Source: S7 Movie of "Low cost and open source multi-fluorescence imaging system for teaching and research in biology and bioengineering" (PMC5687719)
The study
The authors build an inexpensive imaging box (470 nm blue LEDs, blue acrylic excitation filter, amber acrylic emission filter, Raspberry Pi colour camera), with genetic parts and Python software, and test it on bacteria carrying different fluorescent proteins.

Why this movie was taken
It is one of three separate single-strain time lapses (sfGFP, CyOFP, mBeRFP). By its caption, this one shows E. coli (Top10) labelled with mBeRFP, a long Stokes shift red fluorescent protein (excitation 446, emission 611 nm); the parts table lists a constitutive J23101 promoter for this figure's mBeRFP vector. Cells were plated on LB agar from diluted liquid culture. Single panel, colour camera image of a petri dish. The printed clock runs from 9.5 h to 77.2 h over 206 frames, about 20 min apart if evenly spaced; what its zero marks and the temperature during filming are not stated. Scale bar 1 cm.

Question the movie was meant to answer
How do colonies of this strain appear and change over time, and what signal do they give in the camera's red and green channels?

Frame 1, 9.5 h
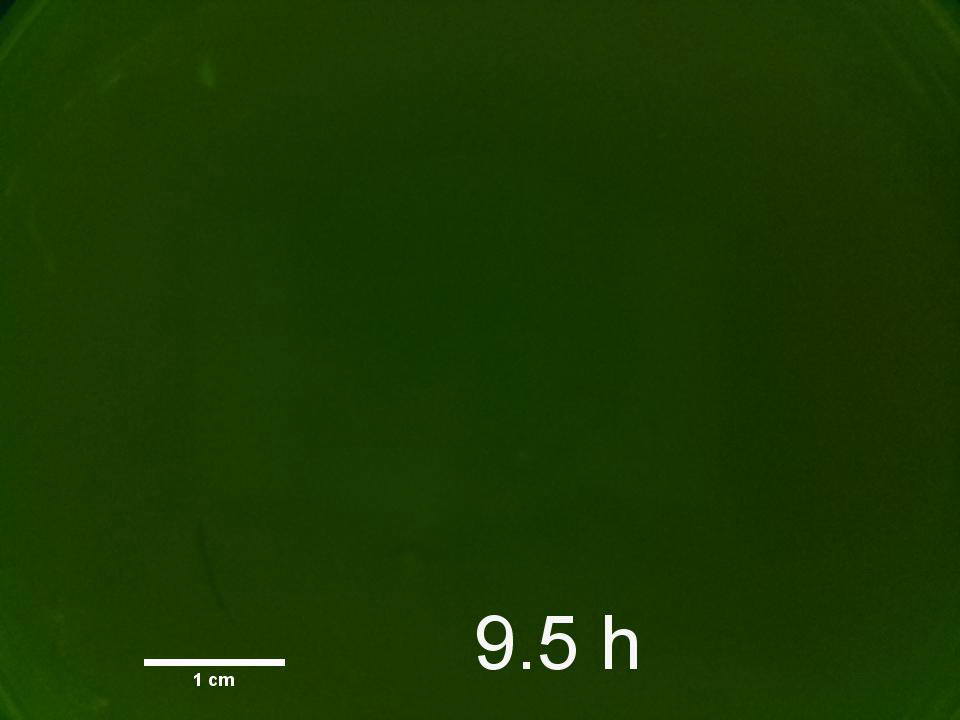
Scattered *E. coli* Top10 cells should be sitting on this LB agar, each able to divide in place and found a clonal colony. Their vector carries mBeRFP behind J23101, a constitutive promoter, so the cells need no inducer to make the protein. Blue light excites mBeRFP directly, and its long Stokes shift puts the emission near 611 nm, where the camera's red channel should collect most of it. The protein must first fold and form its chromophore, a step that needs oxygen in this family of proteins and takes mBeRFP about an hour (half-time) at 37 °C [PMC3688735]. Colony signal therefore reflects cell number, mature protein per cell and local physiology together. In other *E. coli* colonies a narrow margin drives outward spread at a constant speed set mainly by mechanics, while nutrient and oxygen gradients limit thickening [PMC6411370, PMC12106844]. The movie can test the outward part.

At 9.5 h no colony can be made out, even in the close-up. The plate gives only a diffuse, mainly green-channel background, probably LB autofluorescence plus some leaked excitation light. This does not mean the cells are inactive: one pixel spans roughly 70 µm, so single cells and small microcolonies would be lost. The founders are probably in lag or early division, with too little mature mBeRFP to exceed background, but this frame cannot tell those states apart.

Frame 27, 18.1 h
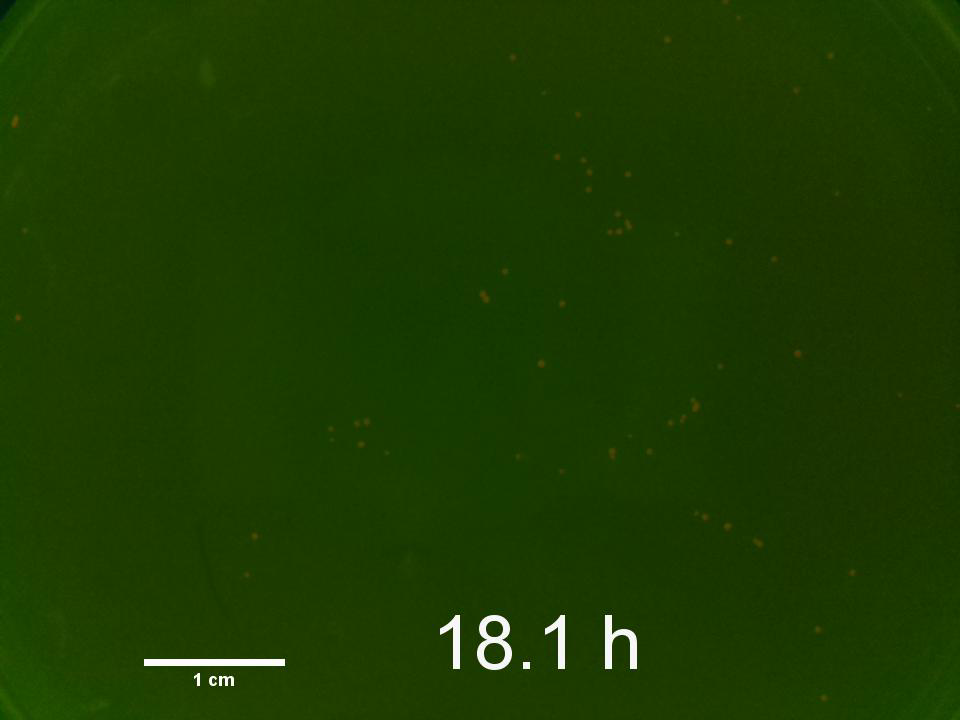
The founder cells have now multiplied into visible clonal colonies, and enough mBeRFP has matured in them to rise above the agar background. The earliest faint spots can be picked out at about 11 to 12 h, about half of the colonies by 13 h and nearly all by 15 to 16 h. By 18.1 h between fifty and sixty are present, the larger ones about 0.4 to 0.5 mm across. Each brightens and widens where it first appeared, as expected for daughters held in place on agar. By 18.1 h the spots add clearly more red-channel than green-channel signal, fitting mBeRFP's long-wavelength emission. In the first faint hours the two channels rise about equally, but movie compression strips colour from such small spots, so this does not show a delay in making the red protein.

The seemingly sudden appearance is probably a detection threshold crossed after hours of hidden division, not a promoter switching on, since J23101 is constitutive. Colonies cross it at different times, and some are still tiny at 18.1 h. Unequal founder lag is a likely cause, though slower growth or less reporter per cell would look similar. Where founders landed close together, neighbouring colonies already nearly touch and will probably compete for nutrients.

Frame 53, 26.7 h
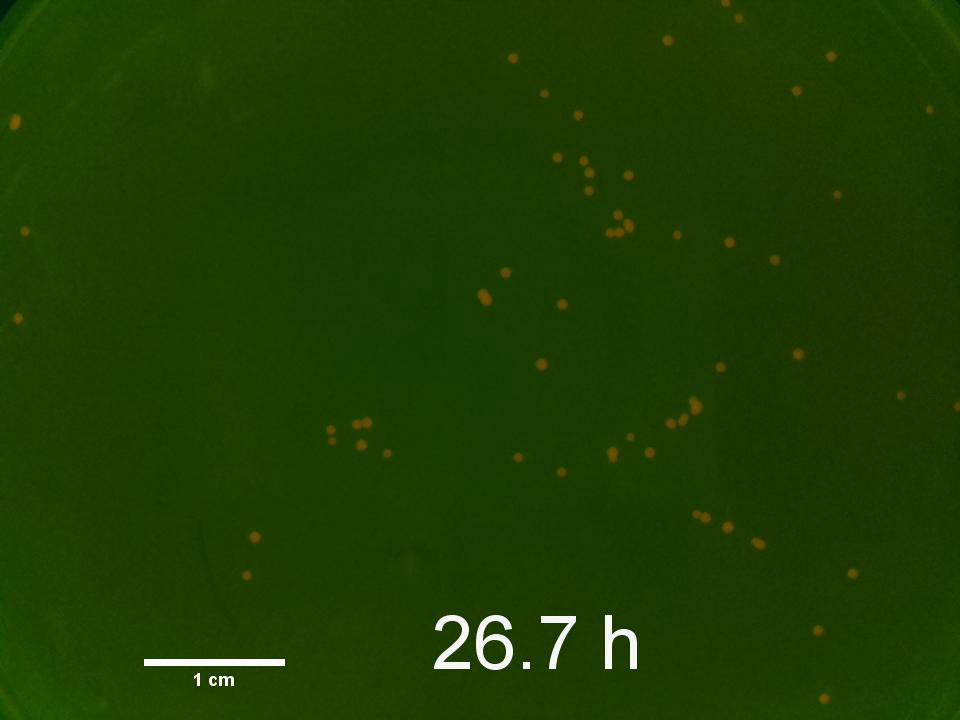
The colonies are now expanding outward and, most strikingly, filling with mature mBeRFP: the red-channel signal at their centres rises about threefold above background. Isolated ones widen from roughly 0.45 mm to nearly 0.7 mm, the largest to about 0.9 mm, gradually and without an obvious burst. Their area grows two- to threefold in 8.6 h, optical blur making the small early sizes uncertain. That is far less than if every cell kept doubling and spreading freely. It fits outward spread driven by a narrow margin, though thickening is invisible from above and cool conditions could also slow division.

Almost every colony was already detectable at 18.1 h, so the interval shows existing clones growing rather than a new wave of founders. The faint latecomers become distinct but mostly stay smaller, as a delayed start would predict. Closely spaced colonies meet and form joined, lobed outlines, their cells probably sharing a depleted patch of agar.

The agar background stays nearly steady meanwhile, so the brightening belongs to the colonies. More cells stacked in the light path, more mature mBeRFP per cell, or both could explain it; constitutive J23101 requires no change in promoter activity.

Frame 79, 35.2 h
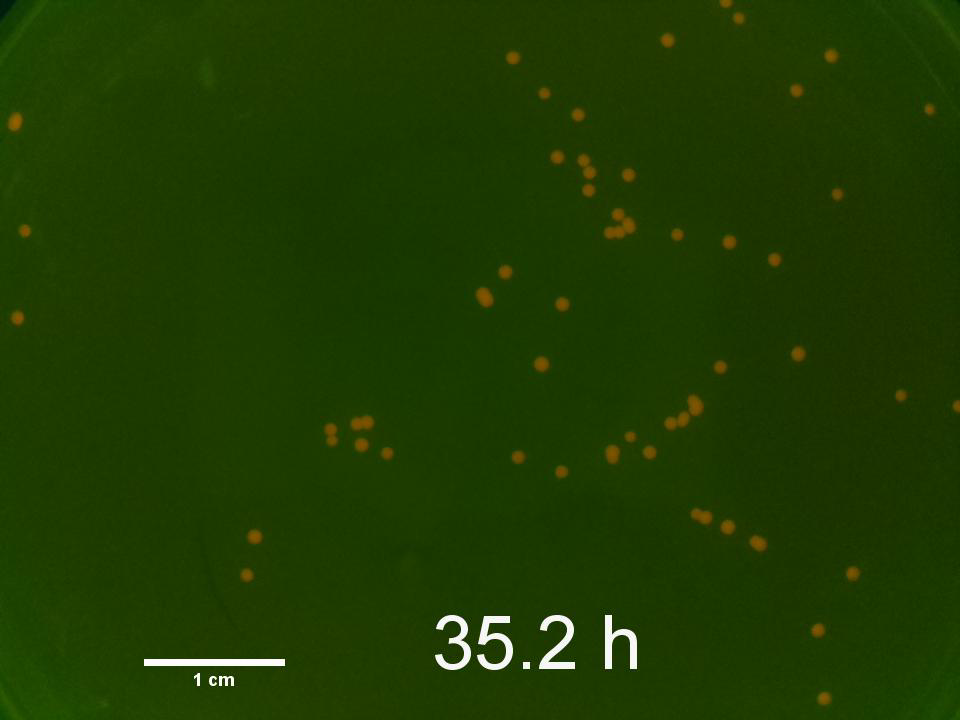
The colonies are still adding biomass and mature mBeRFP, and their margins advance at about the same speed as before. Isolated ones widen from about 0.7 to 0.85 mm and the largest reach 1.0 to 1.2 mm. The gain of about 0.2 mm in width matches the previous interval; area grows proportionally less, about 1.7-fold, only because the colonies started larger. Late-starting colonies gain proportionally more: two isolated ones toward the plate's edge go from about 0.5 to 0.65–0.8 mm. Similar added width regardless of starting size is what spread from a narrow margin predicts, and it supports delayed founding over a lasting growth defect. A small colony crowded between neighbours seems to gain a little less, perhaps because they share its nutrients, though the difference is near the limit of this resolution.

No new colonies appear, and joined ones broaden as lobed masses without visibly displacing each other.

Red-channel signal rises by about a third, gradually and across whole colonies, with no dark centre at this resolution. Interior cells therefore retain fluorescent protein, but stable mBeRFP made earlier could persist there even if oxygen and synthesis have since fallen.

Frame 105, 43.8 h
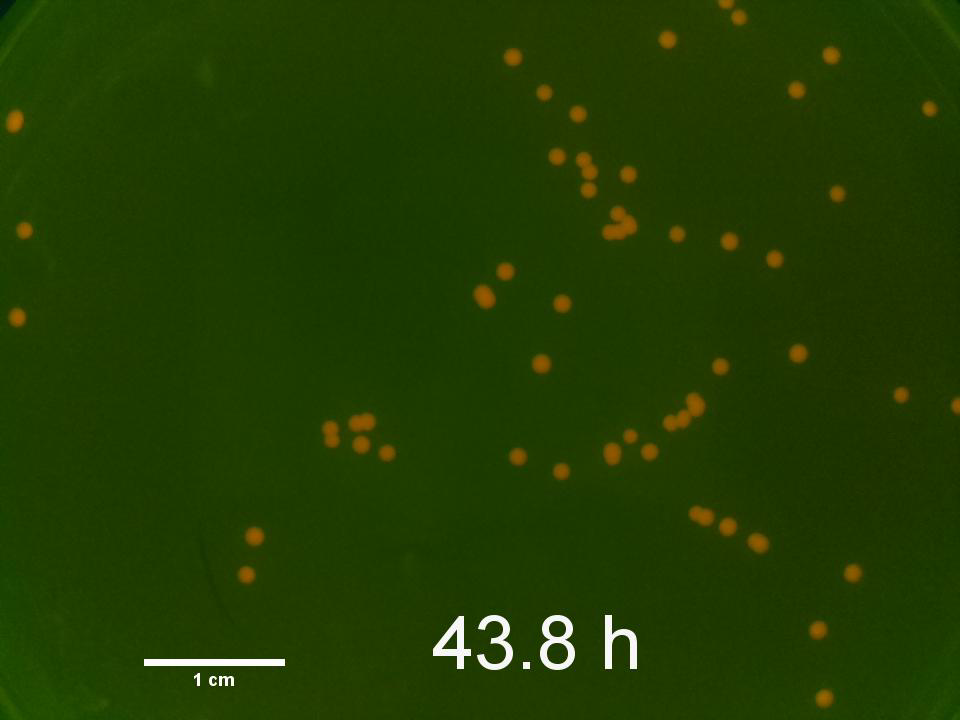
The colonies keep growing and accumulating mature mBeRFP, with no sign yet of slowing. Isolated ones widen from about 0.85 to 1.1 mm, the larger ones to 1.2 mm or more, roughly a 1.6-fold gain in area. The added width, about 0.25 mm, is at least as large as in the previous interval, so expansion is close to steady. In other *E. coli* colonies such constant spread holds while cells at the margin are well fed, with mechanical constraints setting its speed [PMC12106844]. Late-starting colonies near the plate's edge widen by a similar amount. The small crowded colony also grows but remains smaller than its neighbours, so competition has not stopped it.

Joined colonies fill in the notches between their lobes, and no new clones appear. Cells at those contacts probably still have some nutrients.

The red-channel signal strengthens gradually across whole colonies, so total mature mBeRFP in the light path is probably still increasing; thickening and more protein per cell remain inseparable. The faint glow around the brightest groups is probably scattered emission rather than spreading cells, and could slightly inflate widths.

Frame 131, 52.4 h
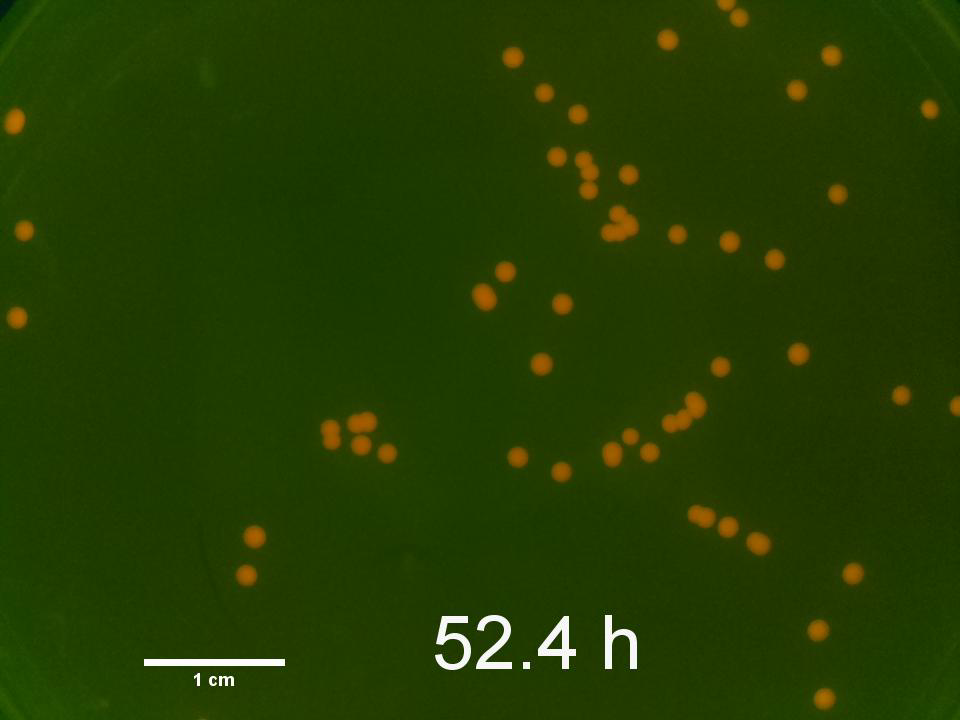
The colonies are still growing outward at an undiminished pace; only the proportional gain in covered area is getting smaller. Isolated ones widen from about 1.1 to 1.35 mm, the larger ones to 1.4–1.5 mm, roughly 1.4-fold in area. The added width, between 0.2 and 0.25 mm, is close to that of the previous interval, so cells at the margin are probably still fed by diffusion from the surrounding agar. Growth is gradual, and no new clone appears inside the field.

The small colony crowded between neighbours also widens, by a little under 0.2 mm to about 1.0 mm, but slightly less than they do, so it lags them somewhat more. It was also among the last colonies to appear, so a late start explains much of its size and local depletion may add to it. Joined colonies broaden together but keep their lobed outlines, with no visible takeover of one by another.

Colonies brighten in the red channel and, more weakly, in the green, the two rising in nearly fixed proportion above the agar. That argues against thicker colonies simply hiding the agar's green-channel background, and fits more mBeRFP whose broad emission or camera bleed-through reaches both channels. No dark centre forms, but brightness alone cannot show whether interior cells still make protein.

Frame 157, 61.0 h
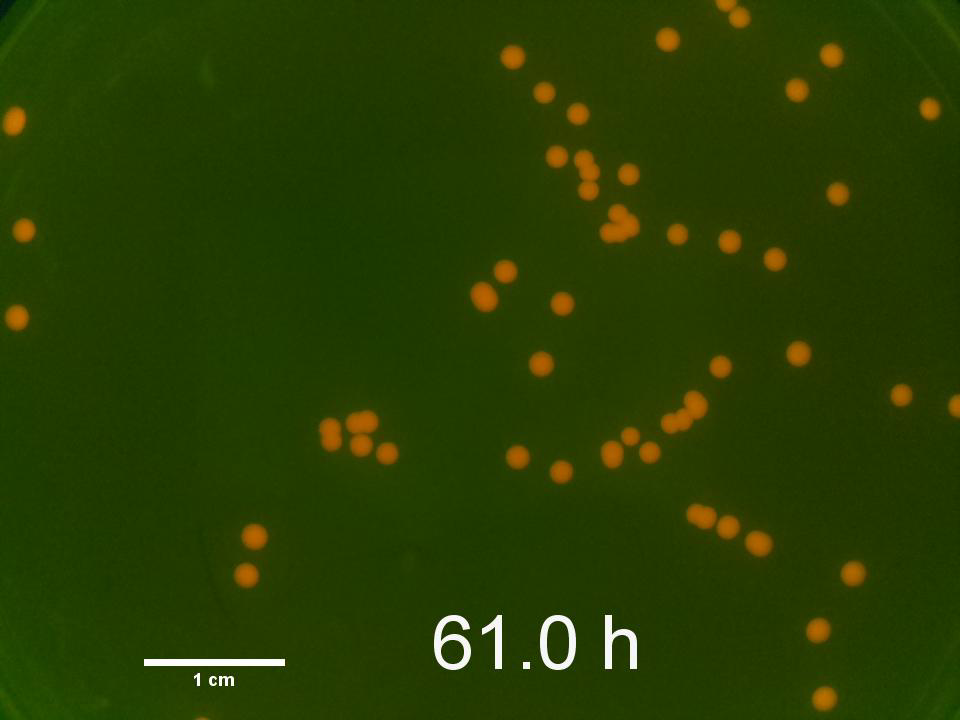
The colonies are still expanding, with the first modest slowing. Isolated ones widen from about 1.35 to 1.5 mm, the larger ones to 1.6–1.7 mm, roughly a 1.3-fold gain in area. The added width is about 0.2 mm, slightly less than in the two intervals before. Nutrients diffusing from farther away as the agar is depleted, accumulated waste or drying could begin to slow the margins, but the change is still small. A colony rooted just outside the view pushes its edge into the frame at the bottom, independent evidence that margins still advance; it is not a new clone.

The small crowded colony widens by about as much as its neighbours, to roughly 1.2 mm, so it stays behind them without falling further back. Local competition is therefore not holding it at a fixed size. Joined colonies keep their lobed outlines.

Red-channel signal at colony centres rises by a further tenth or so, evenly across each colony, and the green channel rises with it. Mature mBeRFP in the light path is probably still increasing. Whether accumulation is slowing cannot be judged without knowing how the camera converts light to signal.

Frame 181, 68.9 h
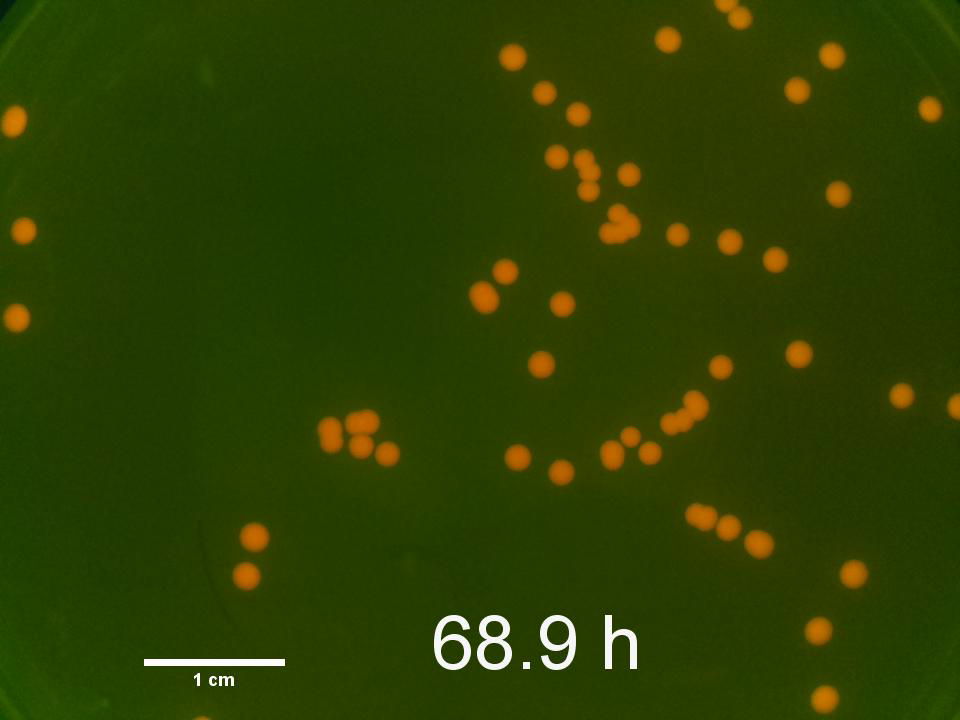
The colonies keep spreading, a little more slowly than before. Isolated ones widen from about 1.5 to 1.7 mm in nearly 8 h, the larger ones to 1.8–2.0 mm, a gain of 0.15 mm or slightly more. The colony at the bottom edge of view also pushes further in. The slowing suspected earlier is now clearer, probably from depleted agar, accumulated waste or drying, but the margins are not arrested. The small crowded colony also widens, by about 0.1 mm, slightly less than its neighbours. Joined colonies keep their lobes, and no new clones appear.

Colony signal also still rises, by several per cent at the centres. Cells may be thickening the colonies, making more mBeRFP or maturing protein already made. The green channel rises along with the red, as it has from the start; bleed-through of mBeRFP's broad emission, cellular autofluorescence or scattered excitation would do this. A slight plate-wide green-channel rise late in the interval, seen even at the dish wall, is an imaging change and explains only a little of it. No dark centre forms, so interior cells retain fluorescent protein, whether or not they still make it.

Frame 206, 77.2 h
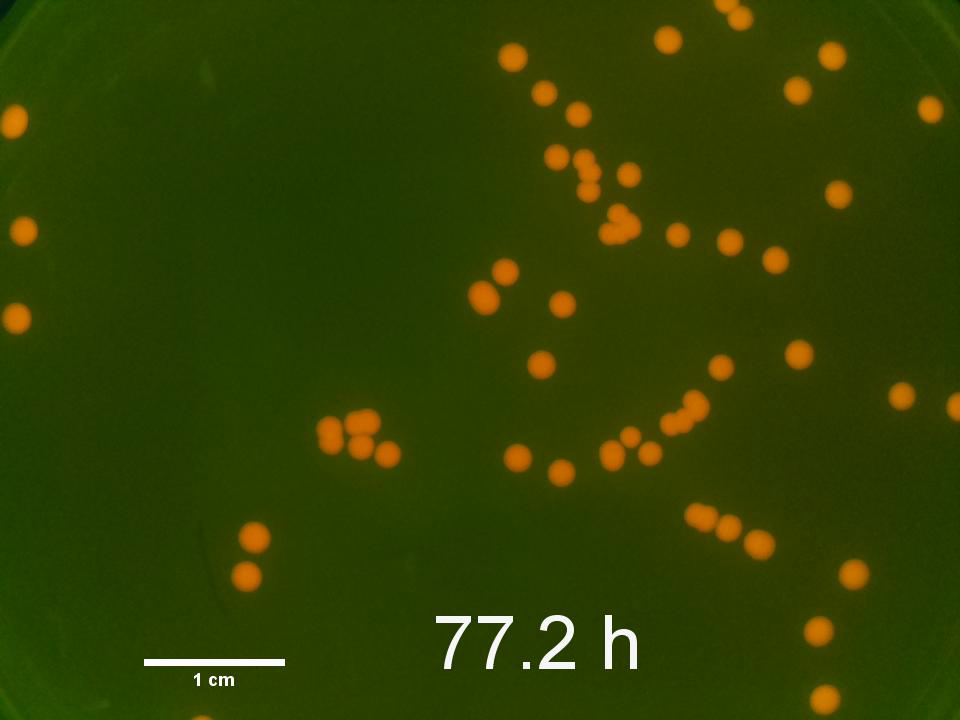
The colonies are still spreading slowly at the end. Isolated ones widen from about 1.7 to 1.8 mm, the largest to 2.0–2.1 mm. This gain of about 0.13 mm in 8.3 h is roughly half the fastest pace seen earlier. Every well-isolated colony followed advances, so their margins still contain dividing cells, while depleted agar, waste or drying probably slows them. Cells deep inside may be in stationary phase, but nothing here reports it. The small crowded colony widens by a similar 0.1 mm and still trails its neighbours, and joined colonies keep their lobes. Isolated late starters near the plate's edge, by contrast, have reached 1.7–1.8 mm, the middle of the size range.

Colony signal rises only slightly, by about 4% in the red channel, and stays even, with no fading or dark centre. Stable mBeRFP would persist where synthesis has ceased, so lasting brightness does not prove continued expression inside. The signal stays mainly in the red channel with a smaller green component. Red-channel glow in the agar between colonies has also grown and is strongest near the groups. Scattered mBeRFP emission is the likely cause; protein leaked from dead cells cannot be excluded.

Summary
Single E. coli cells founded clonal colonies in place, each filling with mBeRFP from the constitutive J23101 promoter. Nothing is detectable at 9.5 h. The earliest spots emerge at about 11–12 h, half by 13 h, and between fifty and sixty are present by 18.1 h, once enough cells and mature protein exceed the agar background. Isolated colonies then widen from about 0.7 mm at 26.7 h to 1.1 mm at 43.8 h, 1.5 mm at 61.0 h and 1.8 mm at 77.2 h, the largest reaching 2.1 mm.

Widening is nearly steady, 0.2–0.25 mm per 8.6 h, until about 52 h. It then slows to about half the peak pace without stopping. In other E. coli colonies, steady spread comes from a narrow margin whose speed mechanics rather than nutrient supply sets, while nutrient and oxygen gradients limit thickening [PMC6411370, PMC12106844]. The late slowing probably reflects depletion, waste or drying. Isolated latecomers nearly caught up, a small crowded colony did not, and joined colonies kept their lobes. No clone appeared late within the field.

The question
The colonies appear as small, round, fixed spots that widen and brighten together, with crowded neighbours joining. Above background, their mBeRFP signal is about three times stronger in the red channel than in the green, as expected for 611 nm emission. Red strengthens fastest from 18.1 to 26.7 h, about threefold, then by smaller fractions up to 77.2 h. Green rises with it throughout, in nearly fixed proportion after 26.7 h. In the sister movies, sfGFP colonies are almost purely green-channel and CyOFP colonies have more green relative to red, so the channels do distinguish the strains.

The movie answers the appearance and growth part clearly (18.1, 26.7, 43.8, 61.0 and 77.2 h) and the channel part well for grown colonies. In the first faint hours compression hides the colour of such small spots. Without a non-fluorescent control, the green part could be mBeRFP bleed-through, cellular autofluorescence or scattered excitation. Brightness also mixes colony thickness with protein per cell.

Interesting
First, start time leaves a longer mark than crowding. Across the plate, colonies that appeared later end smaller (rank correlation about −0.5), whereas distance to the nearest neighbour predicts final size only weakly. The effect of spacing seems to grow with time: closely packed colonies gain slightly less width after 52 h. Other work finds that the link between size and available space strengthens as E. coli colonies approach their final size [PMC8051089]. I am moderately confident, since joined colonies are hard to measure; longer filming and controlled spacings would test it.

Second, colonies stay evenly bright without a dark centre through 77.2 h, although other work finds starved, dying cells inside E. coli colonies within two days [PMC12106844]. Stable mBeRFP may persist in inactive interior cells, or bright outer layers may hide them. I am confident of the pattern at this resolution, not the cause. A degradation-tagged mBeRFP, a death stain or blocking translation late would separate these.

Third, no dim sectors are visible, suggesting that most lineages keep the plasmid and its expression. Confidence is low, because narrow sectors would be missed and selection is not stated. Replating colony rims with and without selection, and imaging at higher resolution, would test it.

